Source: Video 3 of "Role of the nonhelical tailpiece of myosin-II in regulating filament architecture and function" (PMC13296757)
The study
The authors make versions of human nonmuscle myosin-II with the short nonhelical tailpiece at the C terminus of the heavy chain intact, altered or removed, and study how they assemble into filaments, both as purified proteins and in cultured U2OS (human osteosarcoma) cells.

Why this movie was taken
It shows the full-length, unmutated GFP-NM-IIA, for comparison with tailpiece variants filmed the same way. Wild-type U2OS cells expressing GFP-NM-IIA (green, the only channel) were treated with siRNA against NM-IIA and NM-IIB 72 h earlier to lower the endogenous proteins. Y-27632 (10 µM), an inhibitor of the kinase ROCK, which promotes phosphorylation of the myosin regulatory light chain, was added just after the first frame. The paper calls linear arrays of GFP-NM-IIA stress fiber-like structures. Live spinning-disk confocal imaging, single panel, one frame every 5 min, clock in hh:mm (00:00 to 01:35). Scale bar 10 µm.

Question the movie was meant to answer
How does the distribution of GFP-NM-IIA in the cells behave over time after the ROCK inhibitor is added?

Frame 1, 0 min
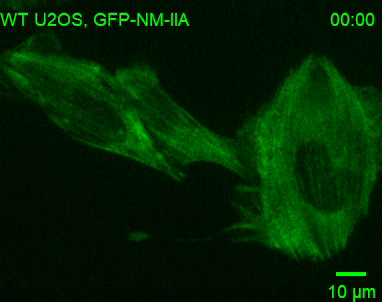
Nonmuscle myosin-IIA is the motor that keeps these U2OS cells under tension. Each molecule pairs two heavy chains with essential and regulatory light chains. From other work, phosphorylating the regulatory light chain unfolds compact, inactive molecules, which join tail to tail into bipolar filaments that pull on actin. ROCK supports this by phosphorylating the light chain and by restraining the phosphatase that reverses it. The short C-terminal tailpiece tunes filament assembly, and intact GFP-NM-IIA sets the baseline for the variants. Y-27632 will test whether the arrays persist once ROCK activity falls, and where the myosin goes.

Before the drug, much of the myosin is assembled and probably bearing load. In the two elongated, overlapping cells, GFP-NM-IIA is concentrated in stress fiber-like structures along the margins and the long axis. The large spread cell carries many roughly parallel arrays that run lengthwise and reach its tapered end and its fringed opposite edge. Its nucleus excludes most GFP, yet faint lines cross that zone, probably fibers passing under or over it. The haze between arrays may be unassembled myosin or filaments too small to resolve. Thin processes on its flank, one trailing toward an isolated GFP-positive patch, are probably retraction fibers, suggesting earlier edge withdrawal.

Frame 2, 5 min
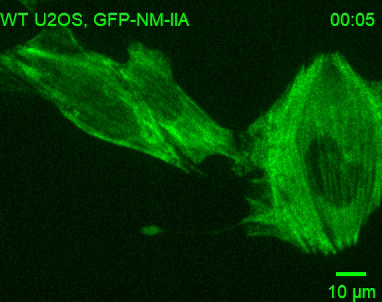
In the first five minutes after Y-27632, most NM-IIA stays in stress fiber-like structures, so any fall in ROCK activity has not yet dismantled them. All three cells keep their marginal and lengthwise arrays, and the fibers crossing the large cell's nucleus are now distinct. The brighter signal is not evidence of new myosin assembly: cell-free background brightens about 1.5-fold too, as a change in exposure or display would produce.

What has begun to change is the cell edge. The second elongated cell pushes a blunt lobe several micrometers outward from its broad end, while its opposite, tapered tip becomes shorter and less defined. Beside that tip, the large cell's flank carries more ragged, granular protrusions without ordered arrays. Reduced contractility may be letting actin-driven protrusion advance; in fibroblasts, Y-27632 alone induces edge protrusion by lowering contractility [PMC4766498]. Ordinary ruffling could also explain it this early, and where the two cells meet I cannot assign every patch to one of them.

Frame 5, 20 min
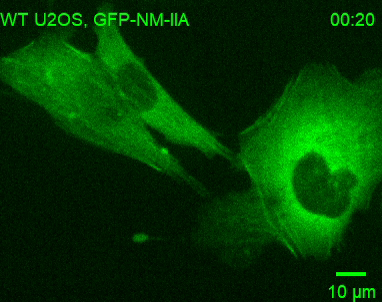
Most of the NM-IIA has now left its stress fiber-like structures, which is what loss of ROCK activity predicts: the phosphatase is no longer held back, light chains lose phosphate, and filaments probably shrink or disassemble. The steepest loss comes between 5 and 10 min, when the fibers crossing the large cell's nucleus vanish and GFP-NM-IIA becomes diffuse in all three cells. It is brightest around the lobed nucleus, probably because the cytoplasm is thickest there. The isolated patch stays equally sharp, so a large focus change is unlikely to explain the loss.

A few arrays survive along the large cell's margins. In cultured fibroblasts, Y-27632 also disrupts central fibers before peripheral ones, where other light-chain kinases such as myosin light chain kinase can substitute for ROCK [PMC7415145].

As tension falls, the edges advance. The large cell's thin, myosin-poor lamella now reaches about 21–28 µm beyond its flank fiber, roughly 10 µm farther than the fringe did at 10 min, and the second elongated cell's lobe keeps lengthening, making ordinary ruffling less likely. The first cell's lower end thins into a tail, perhaps because it retracts poorly.

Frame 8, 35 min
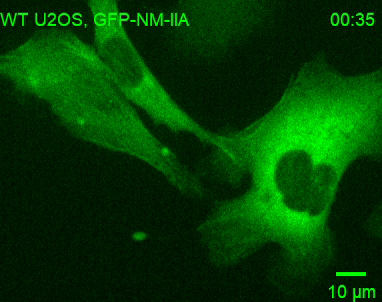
The large cell now loses its remaining flank stress fiber-like structures, so even the more resistant marginal arrays are failing. The long flank fiber fades from 25 min and is no longer distinct at 35 min, leaving only faint lines along the upper margin. Diffuse GFP-NM-IIA keeps rising in the formerly myosin-poor lamella, by about 60% since 20 min. That filling was already under way while the fiber was intact, so cytoplasm probably enters as the lamella matures and thickens rather than only when the fiber gives way.

Without this cortical scaffold, the cell becomes branched. A new thin lobe spreads from its lower end while the margin beside the nucleus draws inward into a smooth concave edge, and the nucleus moves about 6 µm toward the lamella. Residual tension could explain the concavity, but so could cytoplasm moving into the lobes.

The second elongated cell slides off its neighbor, its nucleus moving about 10 µm toward its leading lobe. Ruffled protrusions at its junction with the large cell spread into a thin sheet whose owner is unclear. The first cell's narrow tail broadens and frays, so poor retraction alone does not explain it.

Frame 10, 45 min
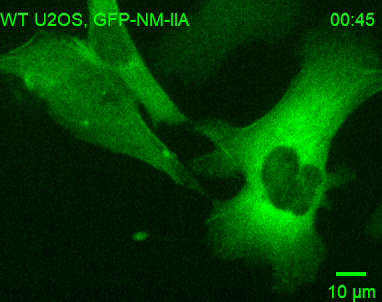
NM-IIA stays dispersed, and the large cell now remodels more than it simply spreads. Its GFP-NM-IIA remains diffuse around the nucleus. A broad lamella advances from its upper end, and the gap between its lower lobes fills in. Yet the margin beyond the nucleus withdraws by more than 15 µm in ten minutes where the cell extends out of view, narrowing that arm. Thin, faint lines there suggest residual myosin arrays that could still pull, though loss of adhesion or cytoplasm flowing into the lobes could also contribute.

The smooth concave edge beside the nucleus roughens by 40 min and has sprouted myosin-poor protrusions by 45 min, probably driven by actin polymerization. The nucleus shifts another 4–5 µm toward the flank lobes.

The elongated cell nearest the large cell withdraws its thin tail from the junction. The sheet left there is continuous with the large cell, which probably owns it. The other elongated cell's frayed tail narrows again, while short streaks and a fine marginal line show its myosin arrays are not entirely lost.

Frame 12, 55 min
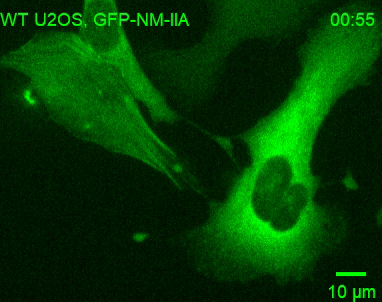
The large cell consolidates its branches into one long axis while its NM-IIA stays diffuse. Its lower lobes merge into a broad, myosin-poor fan, the nucleus moves about 6 µm toward it, and a lamella at the opposite end replaces the narrow arm. Meanwhile the junction sheet withdraws, first its lower lobe and then its upper process, leaving strands and a small patch; another patch remains beyond the nucleus. Its retraction into the large cell supports the ownership inferred earlier. Expanding ends probably draw in cytoplasm as side branches lose adhesion, although residual myosin too sparse to resolve could still pull.

The upper-left elongated cell, farther from the large one, behaves differently: lengthwise and marginal GFP-NM-IIA arrays become clearer by 55 min in its tail, which thins into trailing fibers. Array contrast there is back near its starting level, while its interior stays diffuse. That suggests some filaments persist or reassemble without full ROCK activity, perhaps through other light-chain kinases. The recovery has been gradual and the isolated patch stays equally sharp, so a focus shift is a weaker explanation. On this cell's outer flank, a dense GFP-NM-IIA clump pulls away from the margin, possibly a retracting ruffle.

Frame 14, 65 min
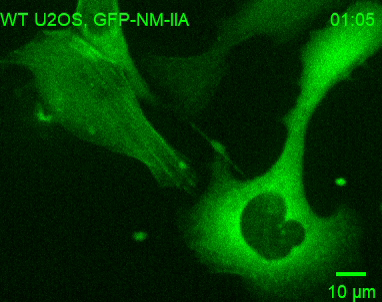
The large cell is dividing its cytoplasm between two poles rather than contracting as one body. The region above its nucleus thins from roughly 20 µm wide to a neck of about 5–6 µm, as diffuse GFP-NM-IIA collects in the upper lobe and around the nucleus. The nucleus moves about 11 µm deeper into the lower fan, faster than before. This supports the idea that the expanding ends draw in cytoplasm; microtubule motors may help move the nucleus. The neck shows no resolvable myosin array, but weak residual contractility could still narrow it.

Old attachments also break: the thread to the patch beyond the nucleus disappears by 65 min and the patch rounds up, while the second elongated cell's tip withdraws from the junction strand, leaving it behind.

The upper-left elongated cell keeps NM-IIA in fine lengthwise arrays, now across more of its body, although its tail is blunter. Their persistence over several frames favors retained or reassembled filaments, but focus could still contribute.

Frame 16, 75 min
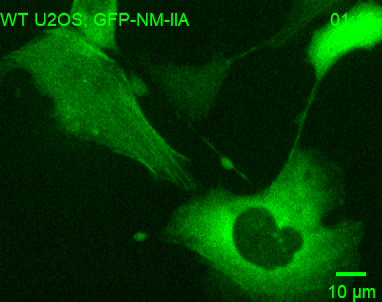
The large cell has almost pinched itself in two without a visible myosin array in its neck. The neck narrows to about 3 µm by 70 min, then to a thread roughly 1 µm wide, as diffuse GFP-NM-IIA brightens in the compact upper lobe, probably because cytoplasm retreats there and thickens it. Poor retraction of the two adhering ends could leave such a tether, as in other ROCK-inhibited cells; membrane tension or sparse residual myosin may help drain it. The dim cell beside it also thins its broad bridge to a thread, so this remodeling is not unique to one cell.

Between 70 and 75 min a new lamella spreads from the base of the neck, suggesting protrusion continues once cytoplasm returns to the nuclear half. The nucleus moves only about 4 µm, slower than before.

The second elongated cell pulls back and leaves a piece of its tip behind. The upper-left cell keeps fine NM-IIA arrays splayed into its tail, strengthening the case for a ROCK-resistant or reassembled population.

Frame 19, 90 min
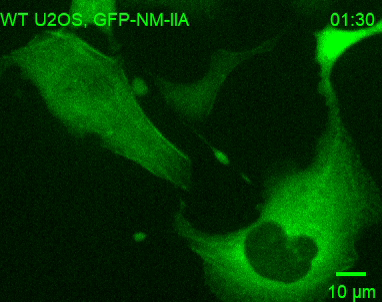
The large cell does not complete its split: the nuclear half refills the tether. Its lamella climbs the thread at 80 and 85 min, and by 90 min the thinnest stretch is again several micrometers wide and ragged-edged, so the thinning was reversible. The upper lobe shrinks to a compact triangle with a thin arm, so some cytoplasm may return from it, though much could have moved out of view. The dim cell's thread also shortens and thickens into an arm, by inflow of cytoplasm or by recoil.

The large cell's side lobe meanwhile narrows to a curved tail with faint lines, possibly residual myosin, and the nucleus moves about 6 µm away from it. Between 85 and 90 min a lobe swells from the edge above the nucleus, as expected where little cortical myosin restrains protrusion.

The upper-left cell's splayed tail arrays fade as a myosin-poor sheet joins their tips by 80–85 min, while its marginal lines persist. Marginal NM-IIA thus seems more durable, unless focus hides the inner arrays.

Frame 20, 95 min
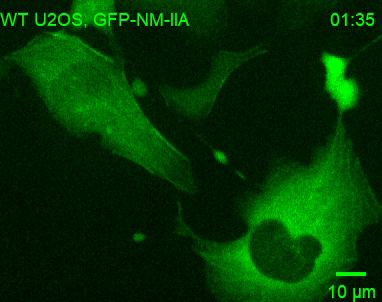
The large cell's upper lobe lets go of its far side and recoils toward the nuclear half. Its broad outer arm collapses to a thread, and the lobe's lower end moves about 14 µm down the neck, leaving a two-lobed, rounded body above a short, thin stalk. Failed adhesion probably released stored membrane and cytoskeletal tension. The lobe's intense GFP-NM-IIA more likely reflects thickness than filament assembly; parts of it reach the display limit, so cytoplasm returning from beyond the field cannot be judged. The dim cell's arm also loses its distal thread and ends in a short fork, so failing attachments are not unique to the large cell.

Faint lines now converge on the stalk from the nuclear half, and one flank straightens. These may be sparse myosin arrays under pull, though membrane folds could look similar. A lamella keeps advancing beside the nucleus.

The upper-left cell keeps its marginal arrays, so the outcome differs between cells. Overall, NM-IIA leaves most stress fiber-like structures within about 10 min and remains largely diffuse to 95 min, with a small persistent or reassembled population.

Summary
NM-IIA filaments pull on actin to tension these U2OS cells, and ROCK helps keep the light chain phosphorylated so that filaments persist. Before the drug (0 min), GFP-NM-IIA occupies stress fiber-like structures in all three main cells. Most arrays persist at 5 min, then largely disappear by 10 min, leaving diffuse GFP-NM-IIA, probably as filaments disassemble or become too small to resolve. Some marginal arrays last longer; the large cell's flank fiber fades from 25 to 35 min.

As tension presumably falls, protrusion and retraction lose coordination. Myosin-poor lamellae spread by 20 min, and the large cell branches and then elongates by 55 min. Its neck thins to a thread at 75 min, refills by 90 min, and its upper lobe recoils at 95 min. In the upper-left cell's tail, arrays gradually regain contrast and are clear from 55 to about 80 min; marginal lines last to the end. These may be surviving or reassembled filaments.

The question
After ROCK inhibition, GFP-NM-IIA moves from stress fiber-like structures to a mostly diffuse distribution, chiefly between 5 and 10 min, and it stays largely diffuse to 95 min. Comparing 5 with 20 min shows this best, since overall brightness steps up after the first frame; 55, 75 and 95 min show its duration and the exception in the upper-left cell.

The movie answers the distribution question clearly for the large cell, but only partly for the population. It follows few cells, without a vehicle control. An isolated patch stays equally sharp throughout, so a large focus change is unlikely, though thin basal arrays could still be hidden or revealed. In the companion movies, full-length GFP-NM-IIA also disperses early in NM-IIA-knockout cells, whereas the version lacking the tailpiece keeps many arrays under the same treatment, which argues that the dispersal is not simply an imaging effect. This movie alone cannot separate monomers from small filaments, show light-chain phosphorylation, or reveal how the variants differ.

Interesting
1. The upper-left cell keeps or regains marginal and tail arrays (clearest 55–80 min) while the large cell stays mostly diffuse. Other light-chain kinases, such as MLCK or MRCK, may sustain them; in fibroblasts, peripheral fibers also resist Y-27632 more than central ones [PMC7415145]. Confidence is moderate for the difference, low for the cause. Test with z-stacks, phospho-light-chain staining and added kinase inhibitors.

2. The large cell's neck thins to about 1 µm and refills without a resolvable myosin array. Opposed protruding ends may drain and refill it without strong local contraction. The reversal is certain, the mechanism tentative. Test with F-actin and membrane markers, blebbistatin, and laser cutting of the tether.

3. The large cell's nucleus moves about 25 µm between 20 and 75 min, while an isolated adherent patch stays put, so stage drift is unlikely. Microtubule motors or cytoplasmic flow may carry it once actomyosin restraint weakens. The movement is certain, the driver unknown. Test by imaging microtubules and the centrosome, with dynein inhibition or LINC-complex disruption.

